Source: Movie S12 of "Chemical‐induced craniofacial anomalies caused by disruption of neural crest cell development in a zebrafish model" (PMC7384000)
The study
The authors expose wild-type zebrafish embryos to 12 chemicals known as teratogens in mammals, and examine the head skeleton, cartilage cells, neural crest gene expression, eyes, otic vesicles and heart.

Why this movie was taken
It is one of 14 matching movies (E3 medium control, DMSO vehicle control and one per chemical) used to examine heart shape and movement at 72 hours post fertilization (hpf). This one is an embryo treated with imatinib, an antineoplastic drug; the stated exposure is 250 µM in E3 medium from 4 hpf, after removal of the chorion, with the solution replaced daily. Single panel, bright-field, no fluorescent marker; colours are not labels. The control movie's legend says samples were embedded in 3% methylcellulose and recorded under a stereomicroscope; presumably the same here. The zebrafish heart has one atrium and one ventricle. Beats were counted in a 10-second window. Frame interval and scale are not given; many frames in the file are repeats.

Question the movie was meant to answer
What do the heart's shape, size and beating look like in an embryo treated with imatinib?

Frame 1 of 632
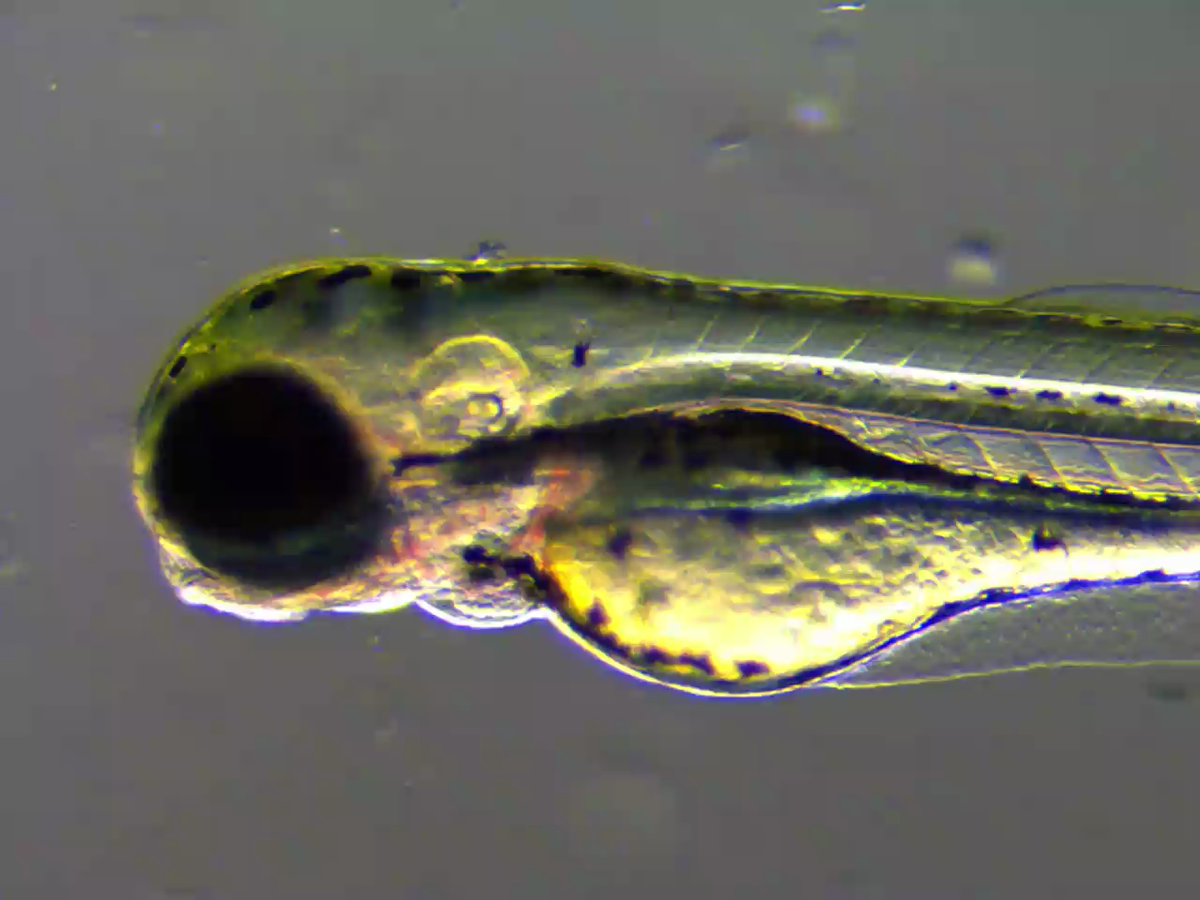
The embryo's heart is a two-chambered pump lying ventrally between the jaw and the yolk. In zebrafish at this age, pacemaker cells at the venous inlet start each beat. The atrium contracts first, conduction slows at the atrioventricular canal, and the ventricle then drives blood through the outflow tract into the pharyngeal arch arteries. Imatinib inhibits ABL, KIT and PDGF receptor kinases, and in other work PDGF signalling helps heart precursors move to the midline. Exposure from 4 hpf therefore spans the whole of heart formation, and the movie asks whether the chambers still looped, grew and beat in sequence.

The body plan is largely intact: the trunk is straight with regular somites, the eye is heavily pigmented, and the otic vesicle holds otoliths. Melanocytes line the head, back and yolk, so pigment cells formed and spread despite the possible block of KIT. The pericardium makes only a small bulge ahead of the yolk, without the large swelling that fluid retention from a failing heart would cause. Reddish tissue behind the eye and above the front of the yolk probably marks haemoglobin in blood, some of it near the heart's inlet. Chamber outlines are partly hidden by melanocytes, and one frame cannot reveal rate or rhythm.

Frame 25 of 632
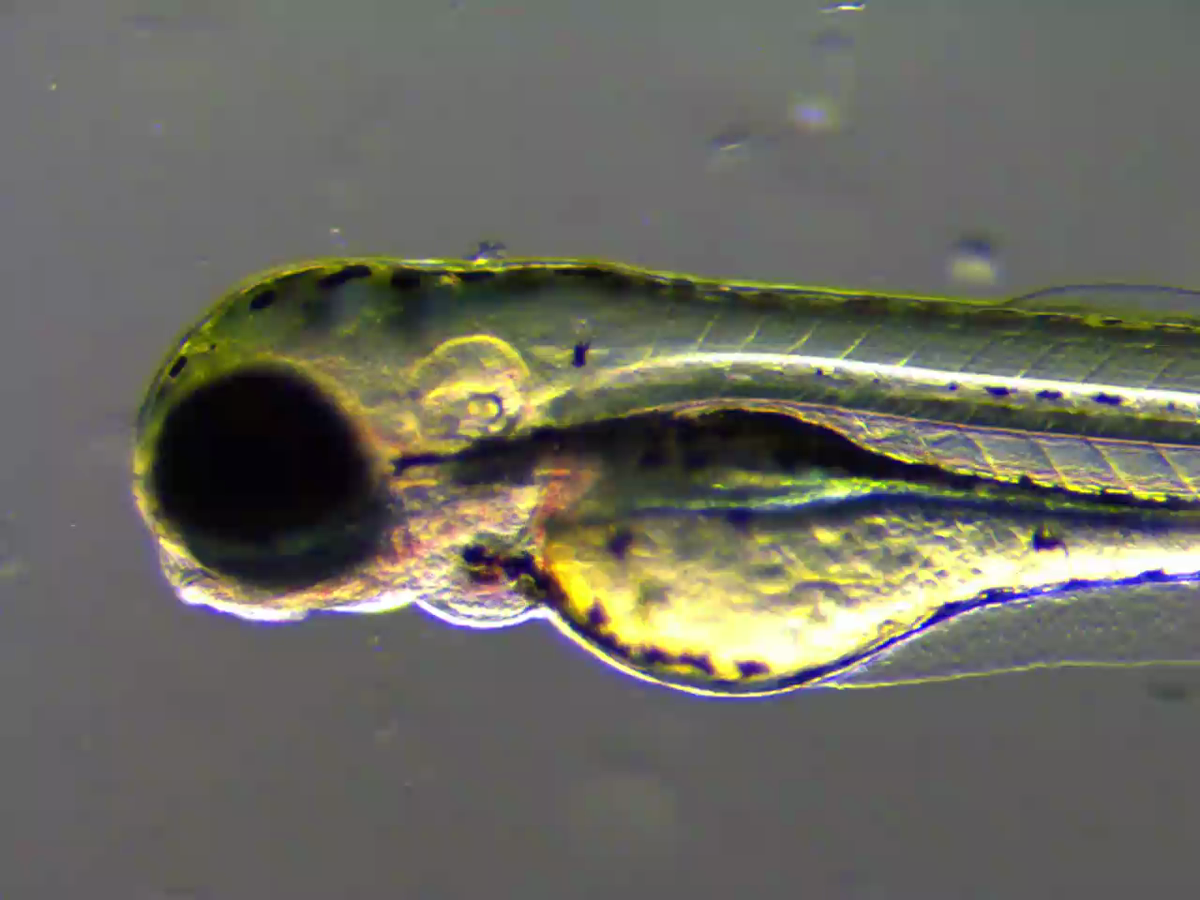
The heart completes one ejection, and the atrium then hands its blood on to the ventricle. A faint remnant in the ventricle clears at once, leaving pale tissue under the melanocytes, while blood gathers just behind and above the melanocytes, between them and the front of the yolk, where the atrium lies. That atrial blood then thins, and a dark patch of blood appears between the melanocytes, as expected if the atrium has contracted and pushed blood through the atrioventricular canal into a relaxed ventricle. This shift supports the earlier reading that the red is haemoglobin in circulating cells. The patch then stays unchanged, but the whole image is frozen over that stretch, so this is no pause in the heartbeat.

So despite imatinib from 4 hpf, the embryo has made red cells and a heart whose chambers pass them on in order. The pericardial outline barely moves, so the heart beats inside its sac without visibly displacing it. The atrial wall is hidden by pigment, so the sequence is inferred from the blood, and one filling phase cannot give rate or regularity.

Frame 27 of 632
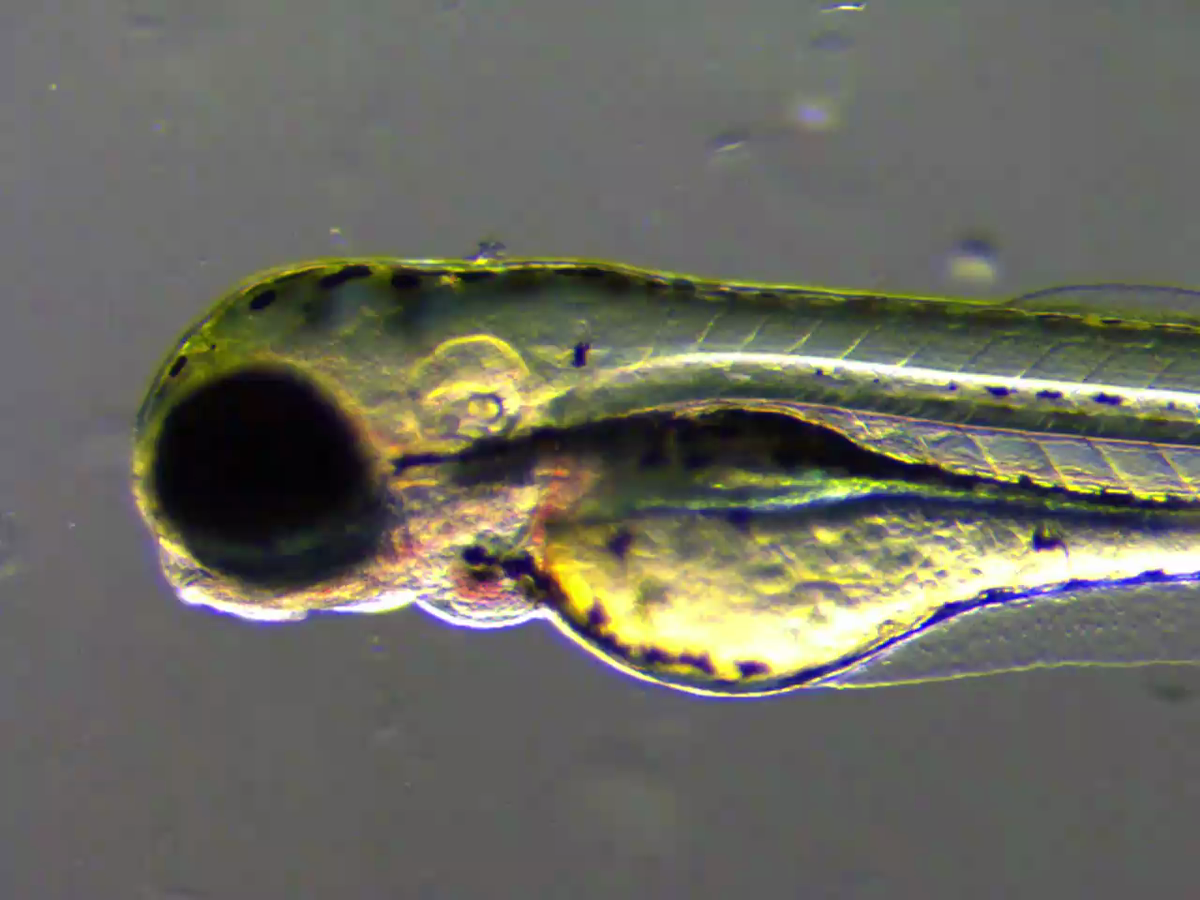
The ventricle reaches full relaxation: its blood-filled area spreads ventrally and toward the jaw, from a small, dark patch tucked among the melanocytes to a broad pool reaching closer to the pericardial wall. This is late filling, with the relaxed ventricular muscle stretching as atrial blood arrives, although a chamber swinging within its sac could also shift the patch. The atrial area behind the melanocytes still holds little blood, while the streak along the front of the yolk is already strengthening. The atrium has therefore probably finished contracting, and blood is starting to collect again at its inlet.

The pericardial outline stays put while the blood inside spreads, so the treated heart has room to expand without pushing the sac outward. The blood area suggests a small but distensible ventricle. It marks the blood rather than the muscle wall, so it gives only a rough idea of chamber size, and no contraction follows yet from which to judge ejection.

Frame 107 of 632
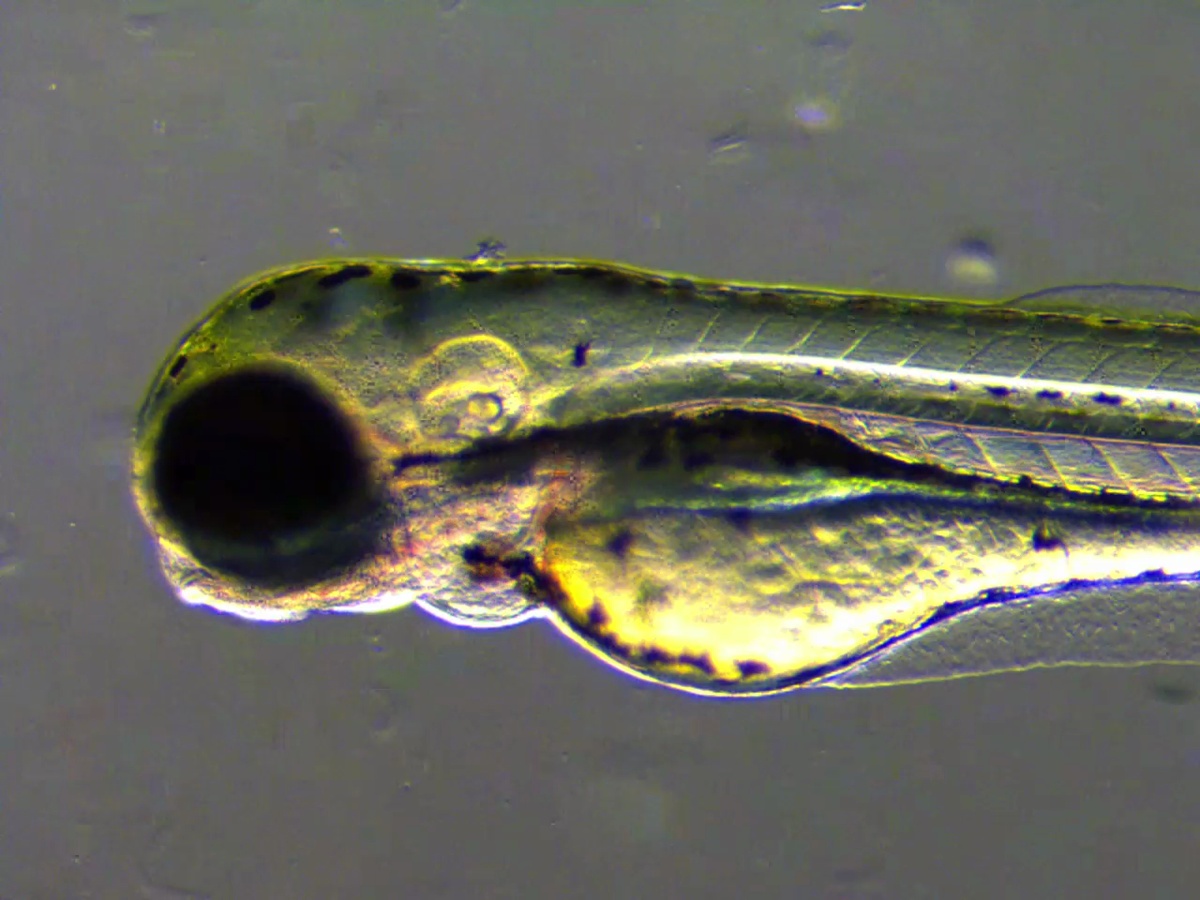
The ventricle now completes the contraction missing earlier and goes on beating: it ejects four times and refills fully three times in this stretch, one beat about every 18 to 22 frames. Each time, the broad blood pool under the melanocytes shrinks and clears, the tissue stays pale, and a dark patch between the melanocytes grows back into a pool of about the same extent. At the end that patch is present again, so the next filling has begun.

The atrial blood behind the melanocytes builds up while the ventricle is pale and drops as the patch returns. This alternation supports atrial emptying into a relaxed ventricle, and suggests that conduction through the atrioventricular canal still delays ventricular contraction.

The near-complete clearing implies substantial ejection despite imatinib, with contractile muscle working against an open outflow tract, although squeezed blood may simply become too thin to see. The pericardium remains small and steady. Without a frame interval, the spacing cannot be turned into a rate.

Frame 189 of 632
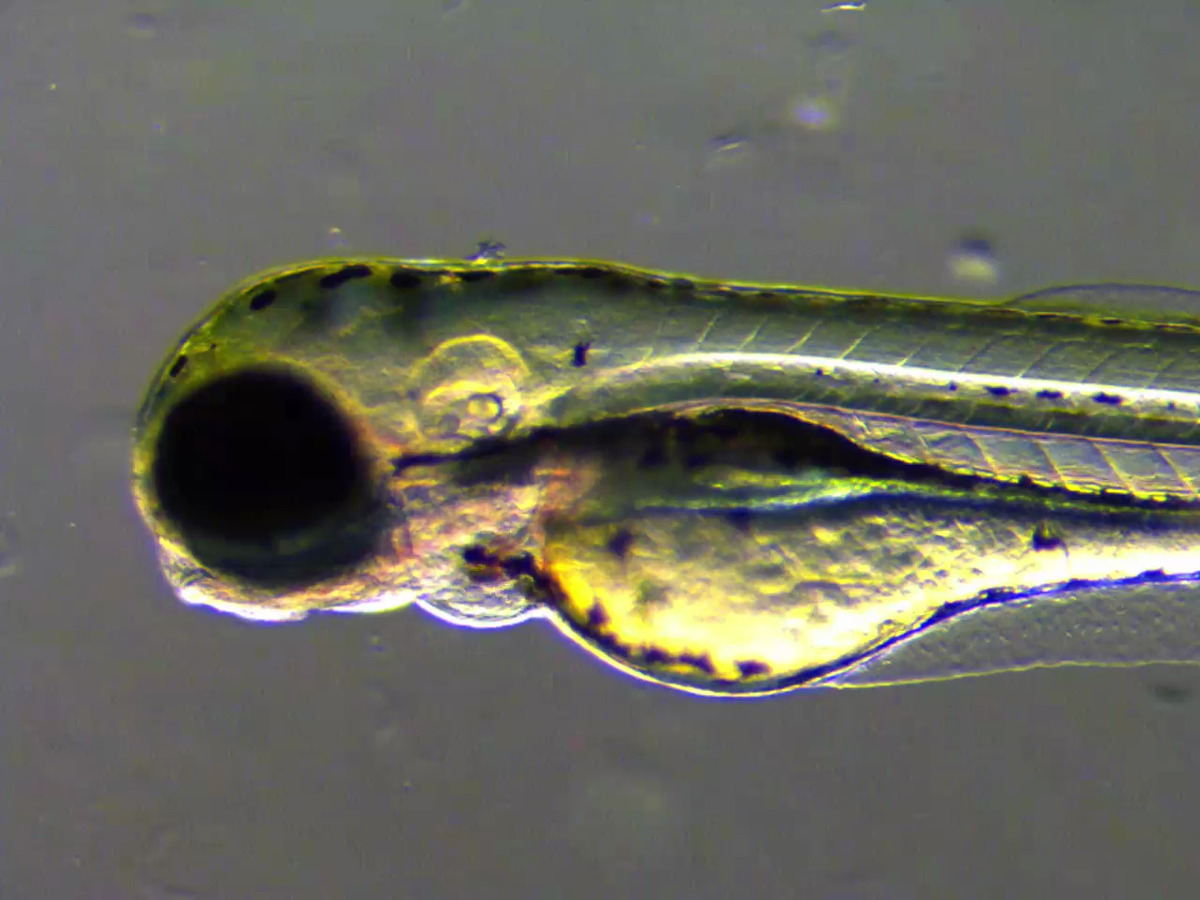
The ventricle keeps cycling: from early filling it fills and ejects four times, one beat about every 20 to 24 frames, before returning to the small, dark patch seen at the start. Each full phase brings blood back to roughly the same area toward the pericardial wall, and each pale phase clears nearly all of it. Relaxation and ejection are therefore repeatable, with no sign that blood is progressively pooling in the chamber.

The atrial blood is plentiful when the ventricle is pale and falls as the small patch appears. This again fits an atrium that refills during ventricular ejection and then empties into the relaxing ventricle, so atrioventricular coupling probably persists under imatinib. The dark patch each time comes just before the broad pool, whereas what remains during ejection lies further ventrally and fades, so the patch marks filling rather than leftover blood.

The pericardium remains small, with no visible fluid build-up. Beats follow one another without a missed one, which favours a steady pacemaker.

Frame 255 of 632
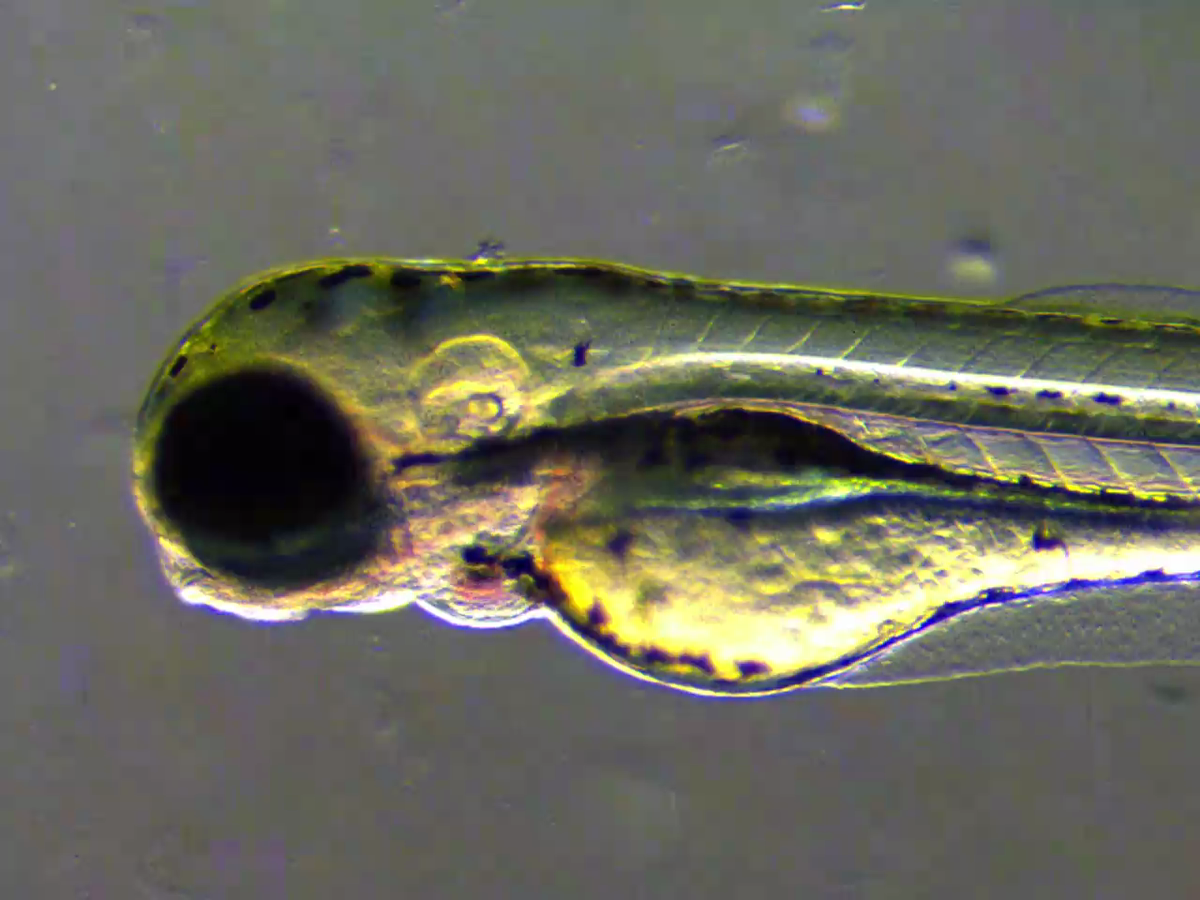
The ventricle continues to eject and refill, filling four times and ejecting three times, and it ends this interval widely relaxed. The dark patch at the start grows into a broad pool, confirming it as early filling, and the later fillings follow about 20 to 22 frames apart. The last one spreads within two frames from a small patch among the melanocytes to a pool close to the ventral pericardial wall. This pool again reaches about the same extent as before, so the treated heart shows neither fading contraction nor progressive dilation so far.

The atrial blood behind the melanocytes rises during each pale phase and has fallen by the time the ventricle is full, as expected if each atrial contraction supplies the next ventricular filling. At both ends of the interval the atrial area holds little blood, because both views fall during ventricular filling.

The pericardium stays small, which argues against marked fluid build-up under imatinib. The even spacing fits a steady pacemaker, though a rate needs the frame interval.

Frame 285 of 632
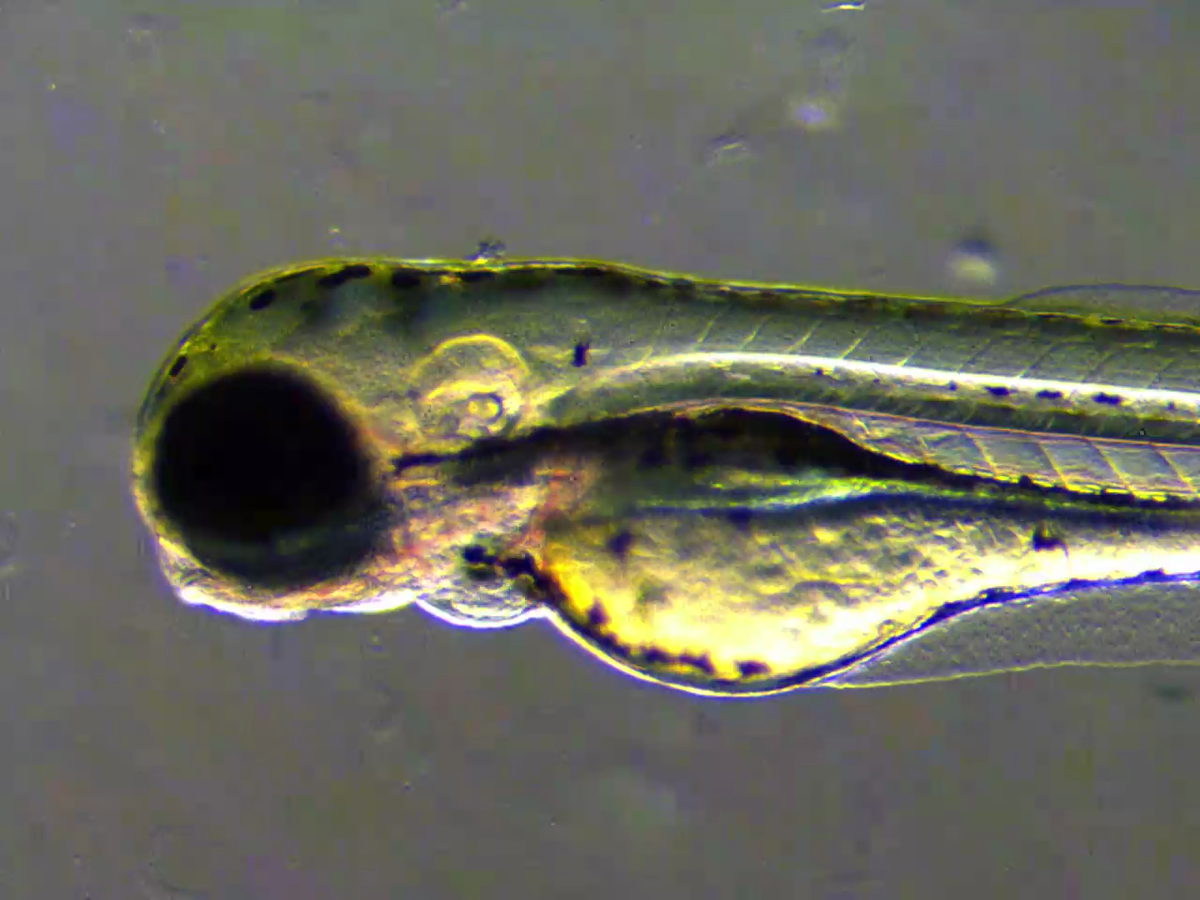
The ventricle goes from full relaxation through emptying and refilling to emptied again, in the clearest order of phases so far. The broad blood pool shrinks to a faint ventral remnant and clears. The tissue stays pale until blood returns as a compact patch beside the melanocytes, spreads toward the pericardial wall and is gone again at the end. From one full state to the next takes about 22 to 24 frames.

The pale phase belongs to a single beat, with no filling hidden in it: the ventricle is finishing its contraction and relaxing while the atrium refills. Atrial blood behind the melanocytes builds up through that phase and drops sharply as the compact patch appears, so the atrium empties at the step where the ventricle begins to fill. The refilled pool matches earlier ones and the pericardium stays small, so ejection remains effective under imatinib.

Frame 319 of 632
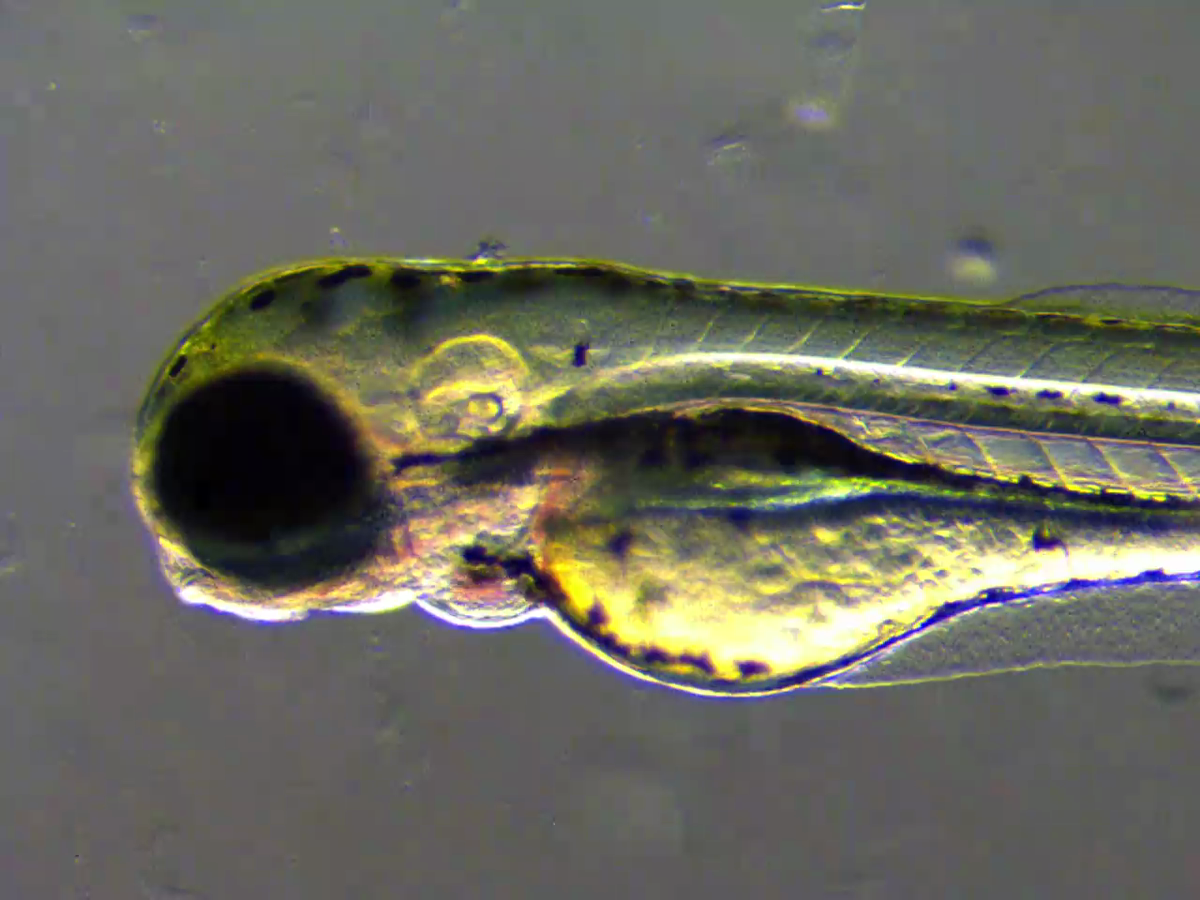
The ventricle stays emptied at first, fills widely, ejects, and is widely filled again at the end. After a pale phase, blood spreads from the melanocytes toward the pericardial wall, clears, and returns about 20 frames later as a pool nearly as large. Filling and ejection are therefore undiminished under imatinib.

Pale phases take up more of each cycle than filled ones, about 12 of 20 frames here. The ventricle contracts, relaxes and waits for atrial blood during this time. No filling is skipped between the two pools, so this is not evidence of blocked atrioventricular conduction.

The atrial blood behind the melanocytes is plentiful while the ventricle is empty and falls just before each pool appears, from a filled area to a nearly cleared one. This again favours the atrium emptying into the ventricle. The pericardium remains small, with no sign of fluid build-up.

